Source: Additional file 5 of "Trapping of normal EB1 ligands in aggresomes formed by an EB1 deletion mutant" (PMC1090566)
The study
The authors express EB1-ΔN2-GFP, a GFP-tagged form of the microtubule tip protein EB1 lacking its N-terminal 100 amino acids, in COS-7 cells. Their earlier work on fixed cells showed that this protein does not localise to microtubules and forms aggregates near the nucleus. Here they study these aggregates by live imaging, immunostaining and cell fractionation.

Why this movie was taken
It belongs to a set of drug tests. Nocodazole depolymerises microtubules. Transfected cells were kept in nocodazole for 4 h, then washed and given fresh imaging medium without drug; filming began 30 min after washout. A companion movie shows cells still in the drug. The only marker is EB1-ΔN2-GFP; microtubules are not labelled. Single-panel widefield fluorescence, 63X oil lens, 37°C, one frame per 10 s, 80 frames (about 13 min in all). The grey scale appears inverted, so darker means more GFP signal. No clock or scale bar is visible in the frames supplied.

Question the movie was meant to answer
How do the EB1-ΔN2-GFP structures behave, in position, size and movement, during recovery from nocodazole?

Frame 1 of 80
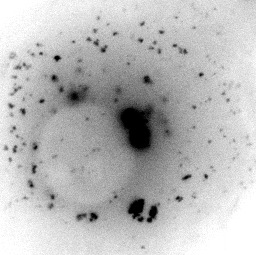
This COS-7 cell is making an EB1 that has lost its microtubule grip. EB1 normally binds growing microtubule plus ends through its N-terminal calponin-homology domain, while its C-terminal half dimerises and recruits partners such as APC and p150glued of dynactin. EB1-ΔN2-GFP lacks most of that N-terminal domain, so it stays off microtubules and aggregates. In other cells, dynein carries small aggregates of misfolded protein along microtubules to the centrosome, where they build an aggresome; whether these structures depend on microtubules in a similar way is what the drug test probes.

The cell now holds its aggregates in a scattered state. A large two-lobed deposit sits against the nucleus, which appears as the paler oval, with smaller clumps around the nuclear rim and dozens of small particles out to the periphery. A diffuse cytoplasmic haze is probably soluble protein plus out-of-focus light. The scatter fits four hours without microtubule transport, but one frame cannot show whether particles dispersed or simply formed there and never travelled in. After 30 min of washout, microtubules have probably regrown substantially, though they are unlabelled here. If transport has resumed, particles should make directed runs, perhaps inward, and merge; without it they should only jiggle.

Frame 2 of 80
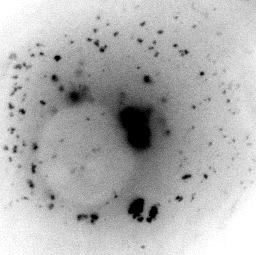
The cell's aggregates are almost stationary over this first 10 s. The large juxtanuclear deposit looks fuller, with the notch near its upper end partly filled, but the haze over the whole cell, nucleus included, deepens at the same time. That general change is enough to push the deposit's dim side arm into saturation, so the fuller outline need not mean movement, fusion or new protein.

Most small particles keep their places in the cytoplasm, moving by less than about their own width, as expected of particles confined or tethered in a crowded cytoplasm. A few shift further, and two faint spots beside the deposit have given way to a faint streak reaching toward it. That could be inward delivery along regrown microtubules, but at 10 s spacing particle identity is uncertain. One interval does not yet show directed transport.

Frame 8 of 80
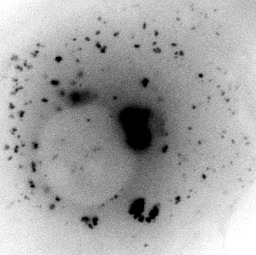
Transport in this cell now looks selective: most aggregates stay put, but one probably makes a fast inward run. An elongated aggregate lying between the main deposit and the cell margin nearest the far-rim clump barely moves for most of the minute, tilts, and is gone in the last frame, just as a similarly dense one appears beside the main deposit. If they are the same particle, it covered about a third of a nuclear diameter in 10 s, roughly 0.5–0.7 µm/s assuming a nucleus 16–20 µm wide. That is too fast for diffusion of so large a particle and would suit dynein on a regrown microtubule, although the run itself falls between frames and neither is labelled.

Most peripheral particles mainly jiggle or turn, so they are probably tethered or not engaged by motors for long runs. On average, though, they end slightly nearer the cell centre on three sides, by less than 1% of a nuclear diameter, a first hint of slow convergence. The clusters at the nuclear rim rearrange without clear fusion, and the main deposit keeps a waist. The faint streak noted earlier did not resolve into a visible delivery.

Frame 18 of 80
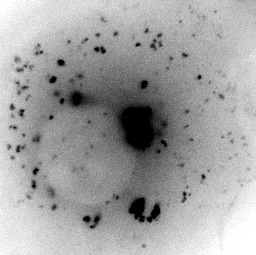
Transport is now bringing material to the smaller cluster on the nuclear rim, not only to the main deposit. A compact aggregate on the peripheral side of that cluster probably moves toward it over the first 30 s, then stops beside it and stays a separate particle. The path is about a sixth of a nuclear diameter, averaging roughly 0.1 µm/s, so short motor runs broken by pauses could explain it, as could drag by surrounding cytoplasm. A neighbouring aggregate also shifts, so their identities could be swapped in the first step.

That cluster rounds up and loses much of its hazy tail, which may be compaction, or tilt or movement into focus; a rim aggregate nearby blurs late on.

The aggregate that appeared beside the main deposit also remains distinct, now with a small companion. Arrival therefore does not mean rapid fusion. Elsewhere small groups reshuffle, and about four in five peripheral particles creep toward the cell centre. The shift is only about 1% of a nuclear diameter in 100 s, but it comes from opposite sides of the cell, so a moving stage cannot explain it.

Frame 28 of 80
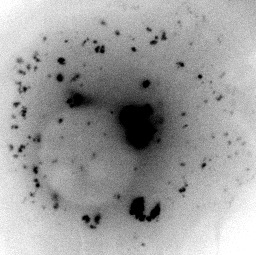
The smaller cluster at the nuclear rim is growing by capture. The compact aggregate that had stopped beside it touches it within about 20 s, followed by a fainter neighbour, and by about 70 s neither is separately visible. Two lobes then stand out again at the same edge, so the particles have probably docked as pieces rather than coalesced. The aggregate next to the main deposit also touches it and disappears midway, leaving a bulge that soon flattens. It probably joined too, though saturation or overlap could hide it.

The peripheral particles keep closing in from opposite sides of the cell, while the main deposit and far-rim clump hardly move. The shift is less than half a particle width in 100 s, at least a hundred times slower than a fast motor run. Such slow, shared movement is what actomyosin contraction carrying the cytoplasm inward would give. Intermittent dynein pulling on many particles could add to it, and without labelled microtubules the movie cannot separate the two.

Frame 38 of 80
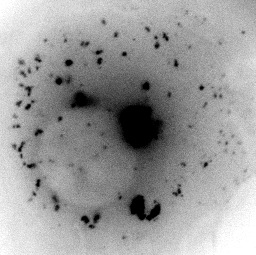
The cell's juxtanuclear deposit is settling into one compact mass. Its waist fills within the first 20–40 s and stays filled, leaving one knob on its peripheral side. Its aggregates have probably packed together, although saturation and tilting still hide internal boundaries. The smaller rim cluster smooths, then shows a distinct lobe again at the end, which supports docked pieces rather than true fusion. Contacts can also loosen: a tightly apposed peripheral pair turns and separates over the interval.

The slow convergence continues on three sides of the cell, by about a third of a particle width, and the cell edge beyond the far-rim clump now retreats too, which points to contraction of the cell itself. Other movements do not simply follow it. A lone particle beyond the nucleus creeps, then covers about an eighth of a nuclear diameter in the last 20 s, mostly along the nuclear rim. Mixed directions and speeds suggest intermittent motor pulling on individual particles over background cytoplasmic flow. Another spot appears near the deposit and stays, but its origin, transport or a focus change, is unclear.

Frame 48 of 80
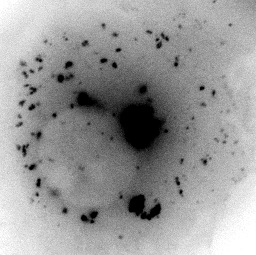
Inward movement now involves single aggregates breaking step with their neighbours, which favours motor pulling over bulk flow for those particles. Of two paired aggregates lying peripheral to the nucleus, one probably swings past its partner after a quiet first half, then heads toward the main deposit, covering about a fifth of a nuclear diameter in 50 s. Its partner shifts only slightly. Allowing for pauses, roughly 0.1 µm/s would suit intermittent dynein activity, though the turn may hide an identity swap. A lone clump that has stayed just off the main deposit since filming began also edges toward it in the last 20 s, with a small particle now in the gap.

The smaller rim cluster loses a lobe while creeping toward the deposit, the lobe staying behind as a separate particle. This strengthens the view that captured pieces are docked, not fused. The cluster's tail also draws out toward the deposit, perhaps from pulling, or from focus.

Beneath these moves the slow convergence goes on, strongest at the two opposite sides of the cell, while faint spots over the nucleus mostly hold position. The peripheral particles thus remain separate but are slowly gathered together.

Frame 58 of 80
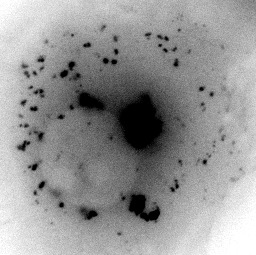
The main deposit grows by a clear capture. The lone clump that had stayed just off its peripheral side since filming began closes the last gap at roughly 0.1–0.2 µm/s, touches the deposit within about 20 s, and then persists as a blunt projection for the remaining 80 s. A smaller particle in the gap is engulfed with it. The two paired aggregates followed in the last interval are different particles and stay outside. Capture is thus quick but rounding-in is not, as expected of solid pieces that dock rather than merge. A small particle between the deposit and the rim cluster also vanishes at the deposit's edge, through capture or overlap.

The rim cluster's hazy tail gradually becomes a dense, sharp extension pointing at the deposit. Dynein pulling on part of the cluster could draw it out, but a lobe rising into focus would look similar.

Peripheral aggregates keep creeping inward on three sides by about a third of a particle width, and the cell edge beyond the far-rim clump keeps retreating. Shared movement of particles and edge fits contraction better than independent motor runs. A distant group instead loosens, and the large clump at the far nuclear rim stays put.

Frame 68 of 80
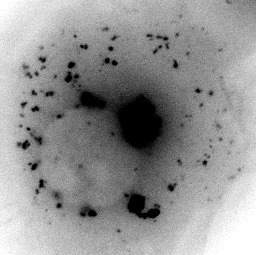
The main deposit is slowly packing in what it captured: the blunt projection narrows into a necked knob that lasts about 70 s, then sinks into a smoother outline in the last 20–30 s. Docked pieces may therefore be drawn in over minutes, although tilt and saturation could hide a boundary that still exists.

The rim cluster may also be gaining material. A small particle on its nuclear side holds still, stretches toward the cluster in the last 20–30 s, then leaves only a faint trace at its edge. That suggests late capture, but defocus is possible.

Near the margin, a paired aggregate pulls away from its group and moves inward about a tenth of a nuclear diameter in roughly 50 s, then stops. At the end, a straight, faint streak links an aggregate on the nuclear rim to a particle farther out, probably a drawn-out strand or a particle caught moving along a track. Such move-and-stop behaviour favours intermittent pulling on individual aggregates, probably by dynein. It rides on the shared convergence of the periphery, which continues at the same slow pace from three sides. Elsewhere a loose trio compacts while another group rearranges sideways.

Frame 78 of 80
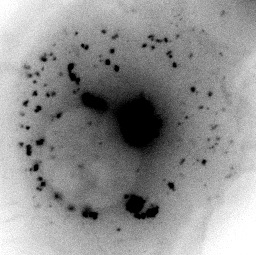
The aggregates outside the smaller rim cluster are linking up before reaching it. Three neighbouring particles stay separate for about 50 s; then the lower two join, and by the end all three form a lumpy chain pointing toward the cluster. The beaded outline again suggests sticky solid pieces docking, perhaps lined up along a shared microtubule, although neither track nor motor is visible.

Contact does not guarantee attachment. A pair nearby touches, then separates by about 50 s, one member shifting toward the main deposit while its partner stays put. Another aggregate is nearly still until the last 20–30 s, then covers about an eighth of a nuclear diameter along the nuclear rim. Such pause-and-move behaviour fits intermittent motor pulling.

The main deposit barely changes, and a spot over the nucleus that had held still disappears late. The periphery goes on closing in at an unchanged pace, about 1.6% of a nuclear diameter in 100 s. About 43 min after washout, the particles are nearer the centre yet still mostly separate: the cell is gathering them steadily, but docking is local and incomplete.

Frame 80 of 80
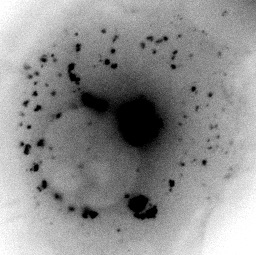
The cell ends the movie with another sign of resumed directed transport. Two aggregates lay side by side peripheral to the smaller rim cluster; one leaves and takes two successive steps of about an eighth of a nuclear diameter each toward that cluster, ending as a blurred spot close to it. The other position stays occupied, although which partner left is uncertain. The speed, roughly 0.2–0.3 µm/s assuming a typical COS-7 nucleus, and the steady heading fit dynein on a regrown microtubule better than diffusion or bulk drift. Docking is not seen.

Elsewhere, a peripheral pair turns upright within 20 s, and the clump at the far nuclear rim, nearly still before, tightens its side arm against its main body. The three-piece chain and main deposit hold their form.

Recovery therefore has two parts: brief runs by a few aggregates, and a slow inward creep of nearly the whole periphery, which has carried long-followed particles about an eighth of a nuclear diameter in 13 min. In the authors' film of cells still in nocodazole, aggregates hold their places, so both kinds of movement go with removal of the drug. What drives the creep is not shown.

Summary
EB1-ΔN2-GFP lacks most of EB1's microtubule-binding domain and collects in aggregates. From 30 to about 43 min after washout, this cell moves them toward its centre in two ways. Nearly the whole periphery creeps inward from opposite sides at a steady pace, reaching about 0.13 nuclear diameter by the end. On top of this, a few aggregates pause and then run, one covering about a third of a nuclear diameter in 10 s near 1 min. Around 3–4 min the main deposit and the smaller rim cluster each take in a neighbour, and by 6 min the deposit has become one compact mass. Near 8 min a clump that had stayed beside the deposit from the start docks on it, and its knob sinks in about 2–3 min later. The rim cluster meanwhile lengthens into a dense bar pointing toward the deposit. By 13 min three particles outside that cluster form a chain, and the far-rim clump has tightened. Most peripheral particles are nearer the centre but still separate.

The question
In position, peripheral aggregates on at least three sides end nearer the centre, by about three particle widths, while those near the nucleus hardly shift (frames 1, 38, 80). In size, the deposit and rim cluster gain pieces by visible docking (frames 18–28, 48–50). Their growing dark outline is not a measure of added protein, because haze over the whole cell, nucleus included, deepens by about half. In movement, the creep is roughly 0.2 µm/min assuming a nucleus 16–20 µm wide; short runs reach 0.1–0.7 µm/s, with identities uncertain at 10 s intervals. In the authors' film of cells still in nocodazole (40X), aggregates stay in place, moving about 0.5% of a nuclear diameter in 70 s against 2% here. This supports recovery of movement after washout. Microtubules are unlabelled and these are different cells, so the driver of each movement remains unproven.

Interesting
1. The cell is probably contracting as it recovers. All long-followed peripheral aggregates move inward, the edge beyond the far-rim clump retreats by about 0.15 nuclear diameter, and the deepening haze could come from a thickening cell. Losing microtubules raises RhoA-driven contractility in other cells (PMC2705188), but regrowth should relieve it, so light damage or dynein pulling are alternatives. Confidence is high for convergence, moderate for contraction, low for its cause. Label membrane and microtubules, and add blebbistatin or a dynein inhibitor during washout.

2. Aggregates stick on contact but round up over minutes, and some contacts release. They probably behave as solid, adhesive pieces rather than liquid drops. Confidence is moderate, because overlap can mimic docking. Test with photobleaching, confocal stacks and photoconvertible tags at unsaturated exposure.

3. The rim cluster extends toward the main deposit, while the far-rim clump compacts in place. The first two may share a collecting centre, perhaps the centrosome, that the third cannot reach. In COS-7 cells another misfolded protein gathers at the centrosome and stays as scattered puncta in nocodazole (PMC4504077). Confidence is low, since focus changes could contribute. Label γ-tubulin, vimentin and microtubules, and film longer in three dimensions.

